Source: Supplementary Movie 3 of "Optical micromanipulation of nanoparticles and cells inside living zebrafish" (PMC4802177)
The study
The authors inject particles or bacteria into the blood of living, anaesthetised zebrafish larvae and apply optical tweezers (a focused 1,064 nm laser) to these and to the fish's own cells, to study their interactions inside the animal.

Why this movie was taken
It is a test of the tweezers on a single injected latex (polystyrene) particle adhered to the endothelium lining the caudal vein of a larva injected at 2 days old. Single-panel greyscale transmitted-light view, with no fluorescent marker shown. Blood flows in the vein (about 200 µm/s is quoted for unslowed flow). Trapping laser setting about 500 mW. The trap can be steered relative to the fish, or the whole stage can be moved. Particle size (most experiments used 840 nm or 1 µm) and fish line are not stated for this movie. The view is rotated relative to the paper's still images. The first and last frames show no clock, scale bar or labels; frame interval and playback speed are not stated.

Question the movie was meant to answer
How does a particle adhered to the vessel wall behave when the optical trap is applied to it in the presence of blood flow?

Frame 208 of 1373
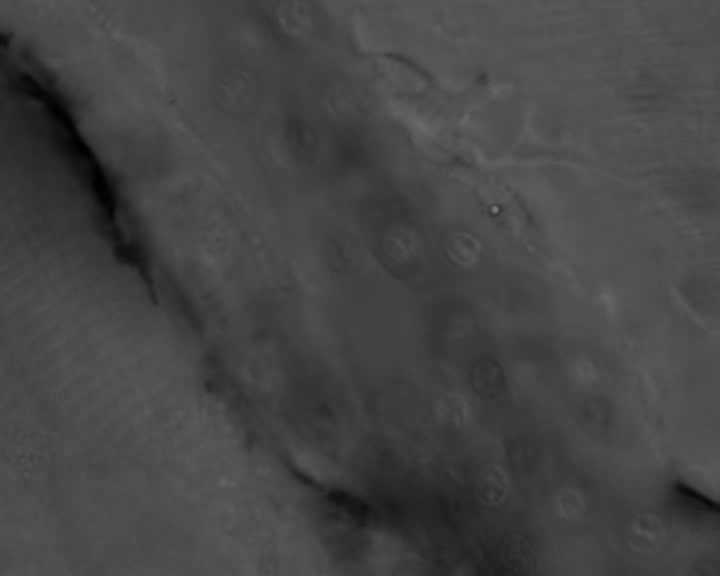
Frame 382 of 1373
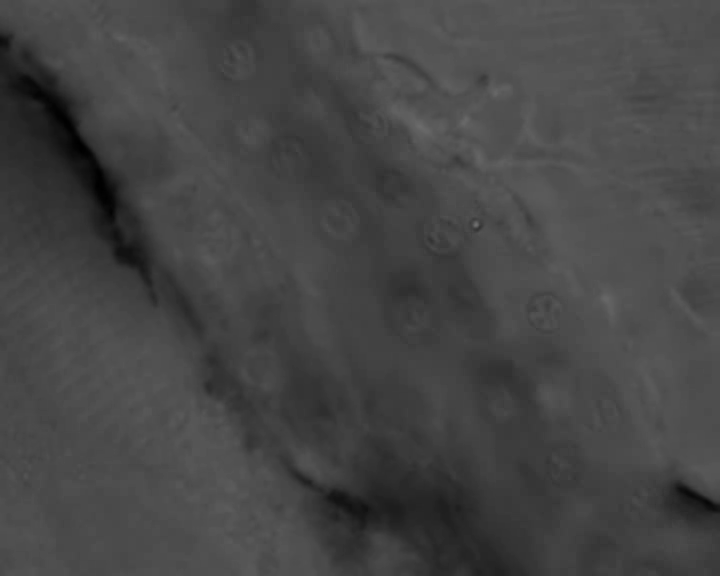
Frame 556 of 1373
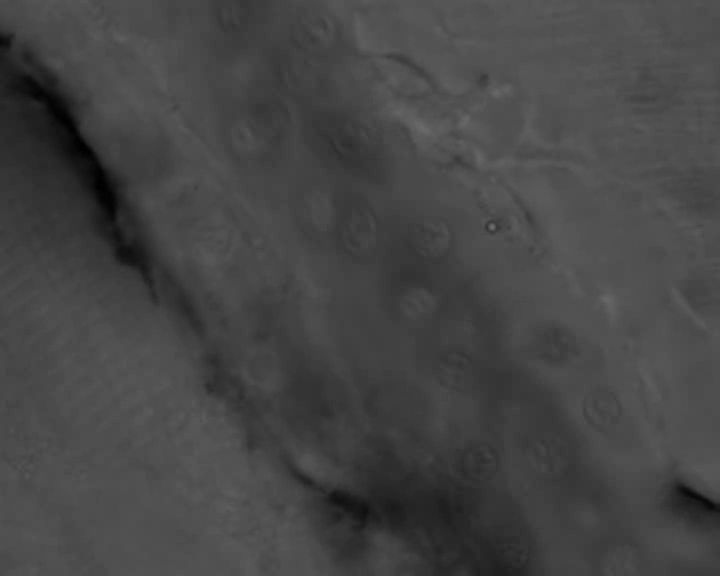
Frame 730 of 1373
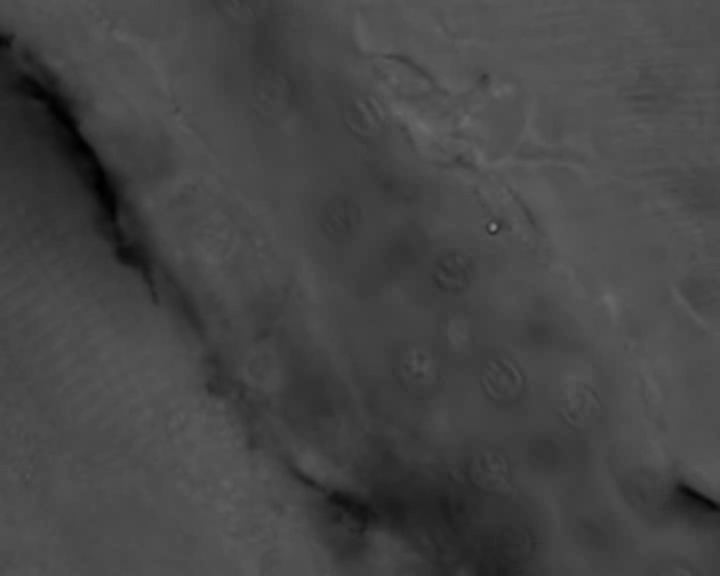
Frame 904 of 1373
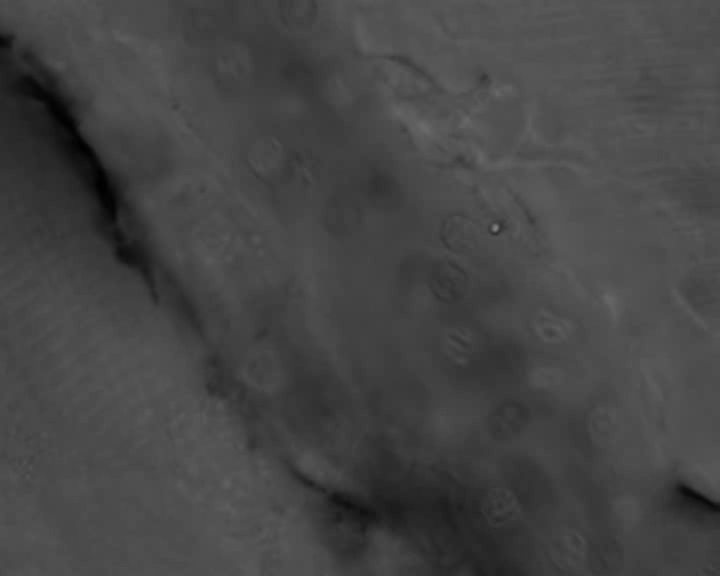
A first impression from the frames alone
The released particle stops near its old site instead of trailing downstream, which points to active shortening of a link. The summary says drag and recoil cannot be separated because both point downstream, but the stopping place carries information. The particle returns about 69 pixels in about 3 frames, roughly 23 pixels per frame. That is slower than the erythrocytes (about 33 pixels per frame), so flow alone could supply the speed. It then stops slightly upstream of its original site. A passive string some six diameters long, anchored at that site, would let blood carry the particle past the anchor until it trailed downstream, and no such overshoot is reported. The move also has a component toward the wall, which flow parallel to the wall does not easily give. Rapid retraction of an endothelial membrane tether fits both facts; chance re-adhesion, an anchor that had slid, or a fast trap move remain possible.

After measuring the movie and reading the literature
Dragged particle snaps back to vessel wall
In the one release filmed, a laser-held particle knocked loose in a zebrafish vein jumped back next to the wall spot it came from and stopped there despite the passing blood, as expected for a shortening membrane tether, which is the explanation the authors already gave.

Several decisive tests could not be run: the frames between release and return are missing, flow right at the wall could not be measured, and no second release was found. Everything below rests on one event.

A particle stuck to the wall of a zebrafish caudal vein was pulled by a laser trap first downstream, then far upstream. It escaped and jumped back. The first reader argued that its stopping place shows active shortening of a link.

The jump is real. Between kept frames 511 and 514 the particle moves 69 px, far more than tissue drift. Because only every third frame is decoded, 23 px per frame is a minimum, and the claim that it was slower than the blood cells fails.

The particle moved at 33 degrees while blood in that interval moved 98 px at 48 degrees, so it crossed the flow by about 17 px toward the wall. It then moved under 5 px while blood travelled about 104 px. Other measurements count against a simple full return. It stopped 13 px into the lumen and 4 px upstream of the pre-pull site. It swung slightly downstream and wobbled for about 30-40 frames before stiffening. It also shifted upstream slowly before the pull and later.

The best argument against a passive string uses the earlier pull. At frame 436 the particle was held 41 px downstream of its site. A string that allowed this, anchored at a fixed point and unable to shorten, would let blood carry the particle back at least that far. It stopped at -4 px. This assumes the same link and anchor throughout, and no re-adhesion. An erythrocyte touching the particle may have added wallward push. Trap carry-back is unlikely, because the published panel keeps the crosshair upstream. The link was not seen and its mechanism is untested: membrane tension would suffice, so 'active' is not supported.

None of five other movies gave a usable repeat.

The paper already states the conclusion: an erythrocyte collision, a particle pulled back 'spring-like', and a nanotube re-incorporated into the endothelium. Figure 1a shows it, and Figure 3a shows a visible tether elsewhere. Tether retraction is known behaviour. What remains new is a measured track of one event that favours recoil over drag, and the incomplete return, which the published 5.5 s panel also shows. Novelty is low.

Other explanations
1. Flow drag alone with re-adhesion near the old site, about 10%. For: 67 of 69 px are along the flow and blood moved about 98 px in that interval; the bead is loose for about 30-40 frames, then stiff. Against: stopping within about 13 px of the old site would be a coincidence; 17 px crosses the flow.
2. Passive string whose anchor slid upstream, about 7%. For: final site is offset 4-10 px upstream and 13 px lumenward, and the particle shifts slowly upstream at other times. Against: reaching +41 and -71 px would need a slide of tens of px; post-556 jitter is at baseline.
3. Erythrocyte pushed it wallward, about 4% as sole cause. A cell touches the particle at 511 on the lumen side and may supply some of the 17 px, but not the stop.
4. Trap carried it back, about 3%. Fig. 1a at 5.5 s draws the crosshair still upstream, but that mark is the authors' and there is no laser log. Earlier trap moves were a few px per 3 frames.
5. Tracking or drift artefact, under 1%: shift far exceeds drift.

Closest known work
PMC4802177 (opened; source): nearest known paper; same event and same interpretation. Left as new: only the measured track and the test of drag against recoil.
PMC8230032 (opened at keyword passages): review of neutrophil tethers, including tethers extracted from endothelial cells and tether retraction given time. Same class of link; differs in cells rather than optically trapped beads in a zebrafish vein.
PMC4809892 (search result only, not opened): by its title, optical tweezers applied to tethers at membrane contact sites.
PMC13578904 (search abstract only, not opened): actin contraction inside nanotubes pulled from axons; a route to truly active shortening that this movie cannot test.

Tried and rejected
Per-frame return speed and path: impossible, frames 512-513 not decoded. Local flow in small windows beside the release point: the nearest-wall window locked onto zero shift, and the 25 px half-width window gave an ensemble direction of 47.5 deg but unreliable single pairs. Unmasked flow for 511-514 rejected because the bead dominated it. Recoil tracking in Movie 10 rejected: bead lost and wall registration drifted. Movie 9 red centroid shows no large jump, but two red objects are mixed. Late bead positions after about frame 1270 rejected as weak signal.

